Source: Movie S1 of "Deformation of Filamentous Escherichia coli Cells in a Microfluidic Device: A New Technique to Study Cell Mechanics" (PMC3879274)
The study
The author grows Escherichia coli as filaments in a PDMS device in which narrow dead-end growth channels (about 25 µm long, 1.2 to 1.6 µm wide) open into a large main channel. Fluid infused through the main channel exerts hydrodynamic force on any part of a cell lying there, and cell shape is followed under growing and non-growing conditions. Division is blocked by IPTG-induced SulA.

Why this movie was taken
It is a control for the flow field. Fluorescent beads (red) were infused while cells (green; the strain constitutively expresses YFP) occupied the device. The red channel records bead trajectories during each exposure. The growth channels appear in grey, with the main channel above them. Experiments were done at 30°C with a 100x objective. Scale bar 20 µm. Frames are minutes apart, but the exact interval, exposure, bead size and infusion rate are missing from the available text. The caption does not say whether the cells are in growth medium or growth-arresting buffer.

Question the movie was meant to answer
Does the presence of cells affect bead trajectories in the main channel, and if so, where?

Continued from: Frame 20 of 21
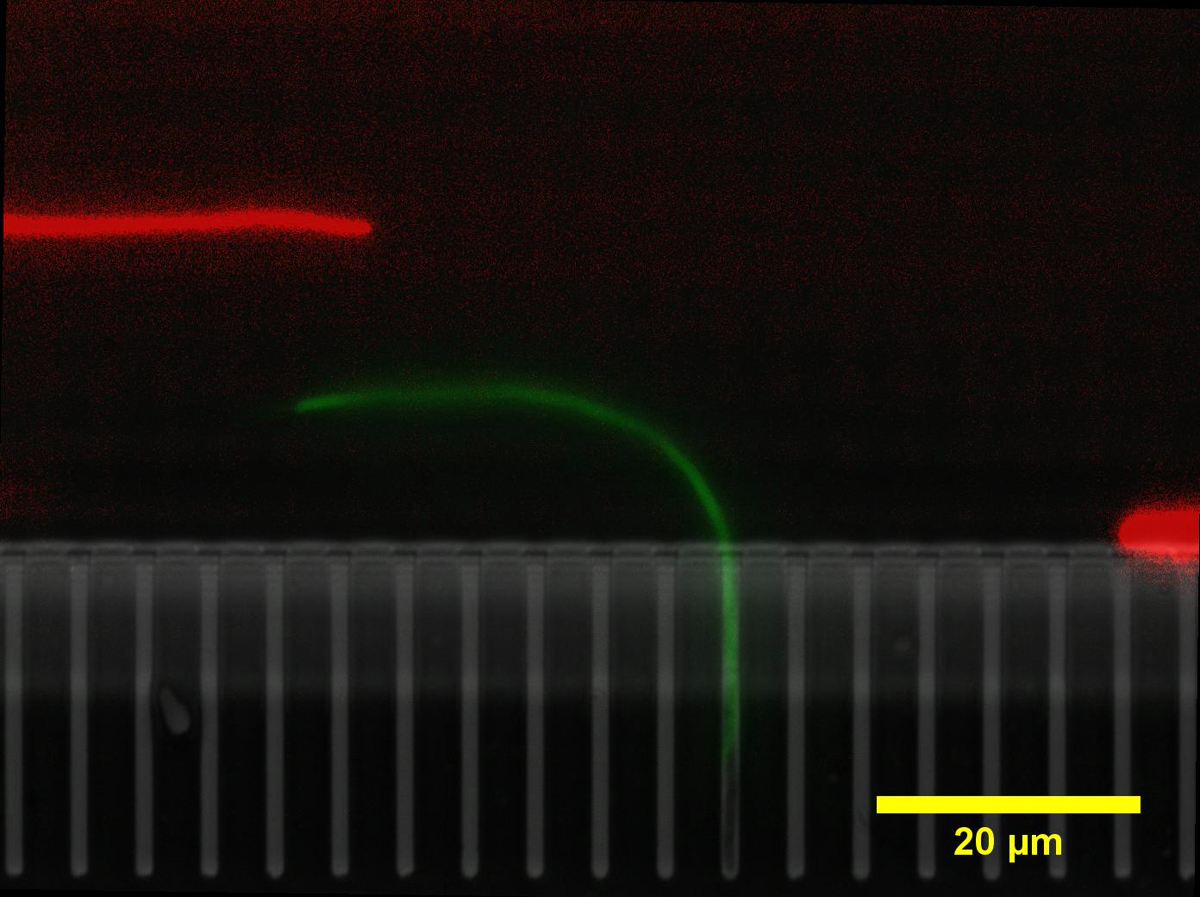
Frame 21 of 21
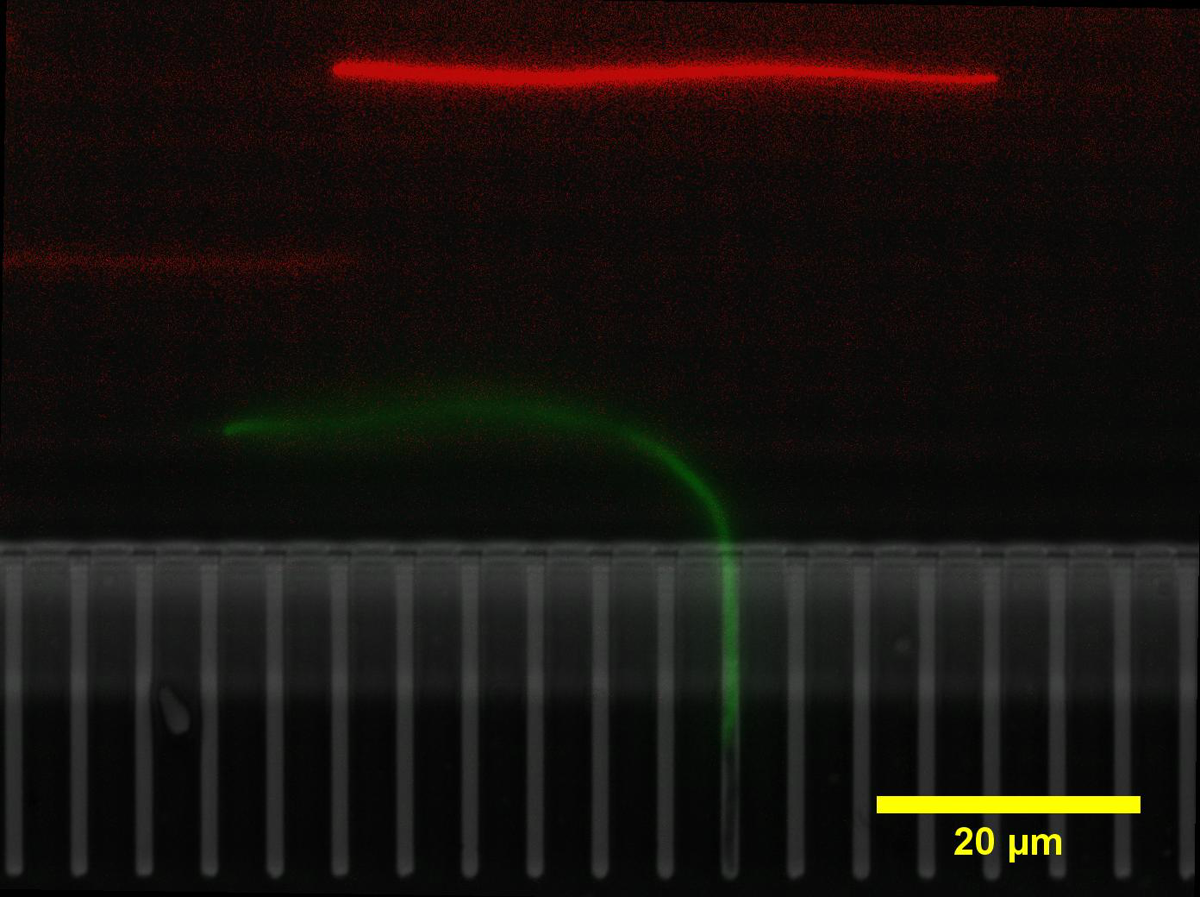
The filament is still growing and still held, and nearly all its new length now trails downstream along the flow. Exposed length rose from about 38 to 43 µm and total length from about 54 to 58 µm, again roughly 7%. The inner end retreated by only about 1 µm, to about 10 µm from the base, so growth explains most of the gain and slipping continues slowly. About 15 µm of wall contact still anchors the cell, and the full release I thought likely is not seen.

The partial YFP dip still sits at mid-length, 28 to 29 µm from the inner end, as it has since the filament was about 30 µm long. If it marks a fixed site, the sheltered half and the outer, bent half have elongated by similar proportions, and the two halves have stayed joined under drag.

Drag has pressed the arch about 1.5 µm closer to the wall, tightening the bend near the mouth. The wallward dip persists, which weakens a momentary fluctuation as its cause; the blurred middle of the outer part suggests wavering or tilt in depth.

A bead about 25 µm beyond the arch shows the usual cell-free waviness, and a faint track about 12 µm beyond the tip is straight. Across the movie, the cell has no detectable effect at such distances; effects within a few micrometres remain unresolved.

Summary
SulA blocks division, so this E. coli cell adds envelope without splitting, while its channel shields and grips it. Between frames 1 and 2 the outermost labelled material disappeared, probably a separate cell, leaving about 18 µm. From frames 2 to 21 the remaining cell grew to about 58 µm, averaging 6 to 7% per frame. It never separated, but from frame 10 a partial YFP dip sat at mid-length, deepest in frame 18. This sustained growth implies nutrient medium. The cell stayed sheltered through frame 6, reached the mouth in frame 7 and stood about 2 µm outside by frame 8. Drag then bent the exposed part increasingly: tip offset was about 1 µm at frame 12, 10 µm at frame 15 and 18 µm at frame 16. Thereafter the outer part turned along the flow, limiting further bending. The inner end began withdrawing around frame 16, reaching about 9 µm from the base at frame 20 and 10 µm at frame 21, yet about 15 µm of contact still held the cell. Times are frame numbers because the interval is unknown.

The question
The movie answers partly. Cells have no detectable effect on bead paths about 12 µm or more away: beads passing 12 to 16 µm beyond the cell (frames 13, 20, 21) show no more than the usual waviness, well under 1 µm, seen beside empty channels (frames 1, 5). In frame 15 a track crossing the cell undulates in step with one 26 µm farther out, so the waviness does not come from the cell. Closer in, a sharp track about 3 µm beyond the tip bows by about 0.6 µm (frame 16), hardly more than a bead farther out, and a defocused track crossing the cell shows no kink. Any effect must therefore be local. The short track beside the cell (frame 12) is weak evidence, because equally short near-wall tracks occur away from it (frame 8). The bead at the tip in frame 19 probably paused on the cell and then slipped off, a contact effect. In companion Movie S2, whose caption reports effects only adjacent to cells, a bead sits on the filament for two frames and a track crossing it slants by about 2.5 µm. Bead depth is unknown.

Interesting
1. The outer part dips wallward past parallel (frames 20 and 21), and the filament in Movie S2 ends with a similar dip. Growth under load may have fixed curvature into the wall; tilt in depth could also explain it. Confidence is low to moderate. Stopping flow, then briefly shocking the cell osmotically, would separate elastic from set-in curvature, with z-stacks to check tilt.

2. The anchor slips unevenly, by about 3.5 µm into frames 18 and 20 but about 1 µm into frame 21. Axial drag may intermittently exceed wall friction. Withdrawal is fairly certain, because an empty pocket opens at the base, and the filament in Movie S2 withdraws about 7 µm in one interval. A membrane dye and varied channel width or flow would test the cause.

3. A partial YFP dip stays at mid-length from about 30 to 58 µm, and briefly becomes as deep as the boundary in frame 1. A partial septum that escaped the SulA block is plausible; uneven cytoplasm is the alternative. If it marks a fixed site, both halves elongated similarly although the outer one bent strongly, so envelope synthesis tolerates this load. Confidence in the dip is high, in its cause low. Membrane dye and labelled FtsZ would test for a septum, and fluorescent D-amino acids would compare growth along the filament.

